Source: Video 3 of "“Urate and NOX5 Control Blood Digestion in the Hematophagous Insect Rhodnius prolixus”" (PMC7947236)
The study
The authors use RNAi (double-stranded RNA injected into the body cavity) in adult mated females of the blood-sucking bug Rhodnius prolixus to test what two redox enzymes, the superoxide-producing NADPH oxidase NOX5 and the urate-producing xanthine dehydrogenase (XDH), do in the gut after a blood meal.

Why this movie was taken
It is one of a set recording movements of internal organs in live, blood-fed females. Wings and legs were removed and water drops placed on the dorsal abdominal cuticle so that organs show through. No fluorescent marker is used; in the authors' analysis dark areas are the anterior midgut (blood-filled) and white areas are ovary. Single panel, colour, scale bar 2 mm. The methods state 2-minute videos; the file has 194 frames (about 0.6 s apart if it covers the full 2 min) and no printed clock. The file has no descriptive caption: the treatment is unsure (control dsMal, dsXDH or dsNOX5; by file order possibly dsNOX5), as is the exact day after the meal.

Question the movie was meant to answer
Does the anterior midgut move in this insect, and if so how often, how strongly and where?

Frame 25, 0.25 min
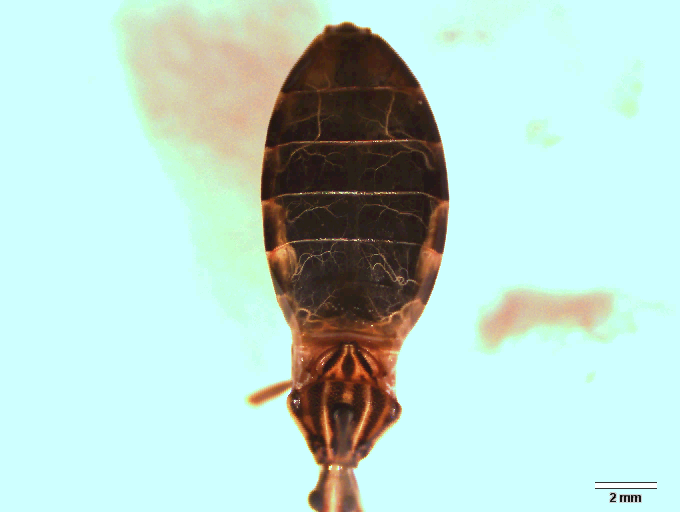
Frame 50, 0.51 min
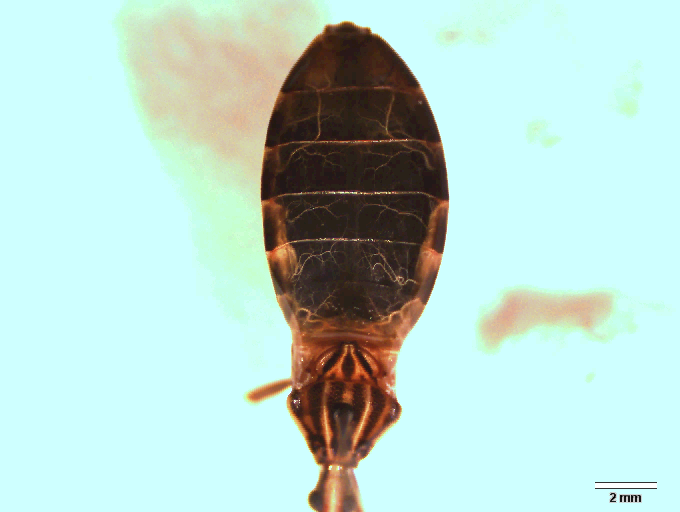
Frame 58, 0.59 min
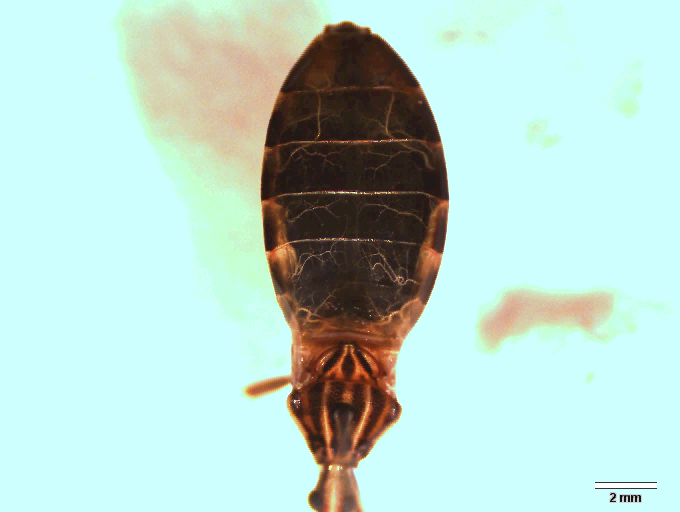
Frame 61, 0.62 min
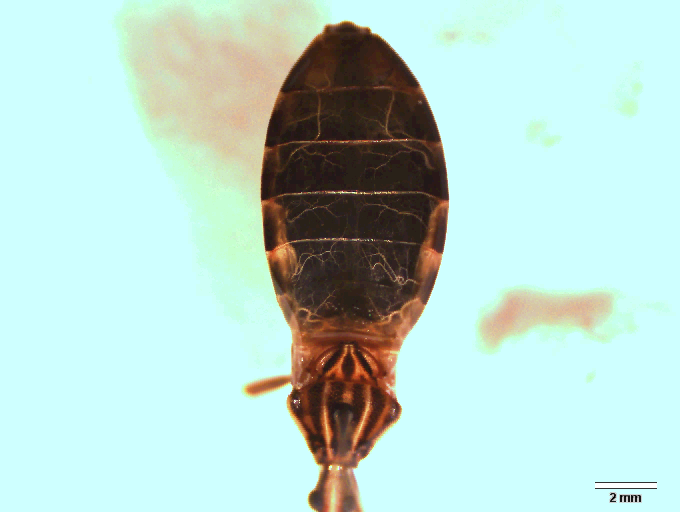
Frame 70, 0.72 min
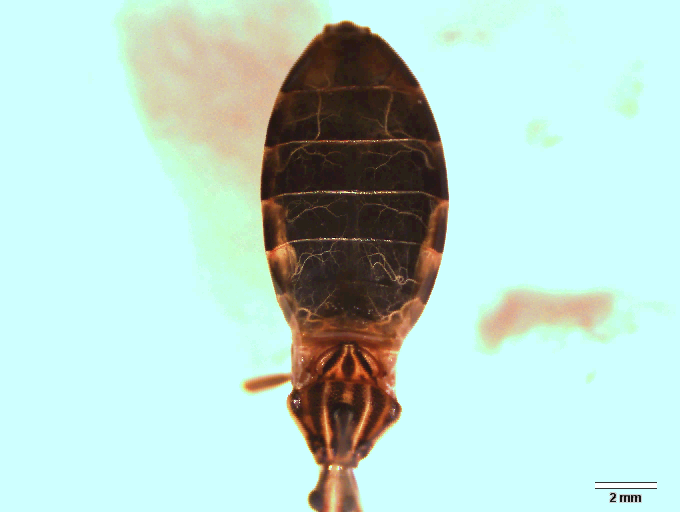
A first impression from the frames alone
Midgut waves come as a clustered bout after more than a minute of near-silence. Seen: one wave finishes by about 0.07 min, then no propagated wave for over a minute. Full waves then start at about 1.45, 1.63 and 1.87 min, with another starting at about 1.98 min. Established: front-to-rear crop waves are known in Rhodnius. Inference: the long silence beside start intervals of about 10, 14 and 7 s suggests a drive that switches between quiet and active states, not a steady pacemaker. A count from 2 min would then depend heavily on when recording started, which matters for any RNAi comparison. Handling or recovery from dissection could also cause the silence.

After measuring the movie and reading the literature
Gut waves pause, then restart: already plotted
In this two-minute film of one blood-fed kissing bug, the stomach is quiet for about 85 seconds and then sends three strong waves and starts a fourth, and the wave times match the authors' own published trace for an animal with the urate-making enzyme silenced.

What cannot be tested comes first: this is one animal with one silence, so neither its cause nor a switching drive can be shown.

The anterior midgut of Rhodnius is a blood-filled bag that squeezes from front to rear. Through the wet back of this female each squeeze appears as a bright notch running along the flank. The question was whether the notches come as a late cluster after a long quiet spell.

In this animal they do. A wave is already passing at the first frame and leaves by about 4 s. No wave then travels along either flank until one starts at 87 s, followed by others at 98, 112 and about 118 s. Speeds are about 0.8-1.15 mm/s. A search tuned to such waves finds the visible ones and none in the quiet period. The gut is not wholly still: weak local movements continue without travelling. There are no repeated frames and little drift.

The other two films differ. The longest quiet run is 85 s here, 17 s in Video 2 and 8-9 s in Video 1 by the same measure. Video 1 beats almost like a clock, 12 peaks 9 s apart; Video 2 has six waves 13 to 25 s apart.

The source paper says what this film is. Figure 2C gives one two-minute trace per treatment. Its dsXDH trace is flat, then peaks at about 90, 100 and 113 s; a box near the front of the left flank here peaks at 89, 99.5 and 114 s. All 6 dsNOX5 peaks match Video 2 and all 12 control peaks match Video 1. So Video 3 is almost certainly the dsXDH animal, not dsNOX5 as file order suggested, and the silence followed by a cluster is already in print as a curve. In the passages read, the text says only that the pattern is altered and the frequency reduced.

The reader's interpretation goes further than the film. A gap this long among four or five randomly placed waves has a probability of 0.01 to 0.03, but it was chosen after being seen. Slow, irregular firing or recovery from handling remain possible; another Rhodnius study rested its insects for 30 minutes to limit handling stress. Against simple recovery, a wave was running when the film began. Left-flank waves grow over the bout, right-flank waves do not.

For this animal, a count does depend on where the two-minute window falls. The paper's group means come from 14-27 insects, which softens that concern. Whether XDH loss makes the rhythm episodic while NOX5 loss only slows it needs longer recordings of several animals.

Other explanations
The first concerns cause; 2 and 3 describe timing and can overlap with it.
1. Handling or recovery after wing and leg removal or the water drop, about 25%. For: the quiet comes early, left-flank waves grow afterwards, and another Rhodnius study rested insects 30 min because of handling stress. Against: a full wave is already passing at frame 1; Videos 1 and 2, filmed by the same method, show no such silence. Time since preparation unknown, so untested.
2. A drive that switches between quiet and active states (the reader's reading), about 30%. For: a long gap beside 7-14 s intervals; 4 or 5 waves placed uniformly would leave a gap of at least 0.72 of the record with P = 0.03 or 0.01. Against: one gap, picked after seeing it, cut by the record's edges. The needed test (repeated alternation in 20-30 min) cannot be run.
3. Slow, irregular firing in a weakened gut without states, about 40%. For: Video 2 is slow and irregular without silence. Against: the same P values, only moderately.
4. Focus, illumination, drift or splice artefact, below 2%. Against: no repeated frames, small drift, both flanks agree, the search finds the visible waves, and the paper's independent trace agrees.

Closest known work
Nearest: PMC7947236 (source; passages and Figs 2, 5, 7 opened): the same record, plotted in Fig 2C as dsXDH. Left as new: only the opening and fourth waves, which lie outside or at the edge of the printed trace, the speeds, and the remark about clustering.
PMC4405368 (opened in passages): Rhodnius crop waves seen through the dorsal cuticle with wings removed; counts complete anterior-posterior waves over 3 min, leaves out local contractions of segments II-III, rests insects 30 min first; anti-allatotropin in the meal lowers the wave rate for 90 min. Same kind of wave and view; reports rates, and no bouts or silent gaps in the passages read.
PMC3390896 (opened in passages): Rhodnius hindgut contracts spontaneously with variable strength and frequency; another gut region.
PMC2933646 (opened in passages): Drosophila larval midgut peristalsis; nothing on silent gaps or bouts in the passages returned.
PMC3969292 and PMC3841069 (not opened, abstracts only): honeybee and blowfly crop contractions.
Montezano et al. 2018, cited by the source for Rhodnius gut motility, did not come up, so was not checked.

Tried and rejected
Whole-frame differences were too noisy to show the waves. A first peak finder assumed waves darken the flank; they brighten it, so its timings were discarded and redone. Small box-trace peaks near 31, 62 and 75 s were rejected as waves because the slant search finds none then. In Video 1, two boxes gave only 3 peaks each; two others, one of them at the gut-ovary edge, gave all 12. Growth of wave size as evidence of recovery was dropped as a general claim, since the right flank does not show it.

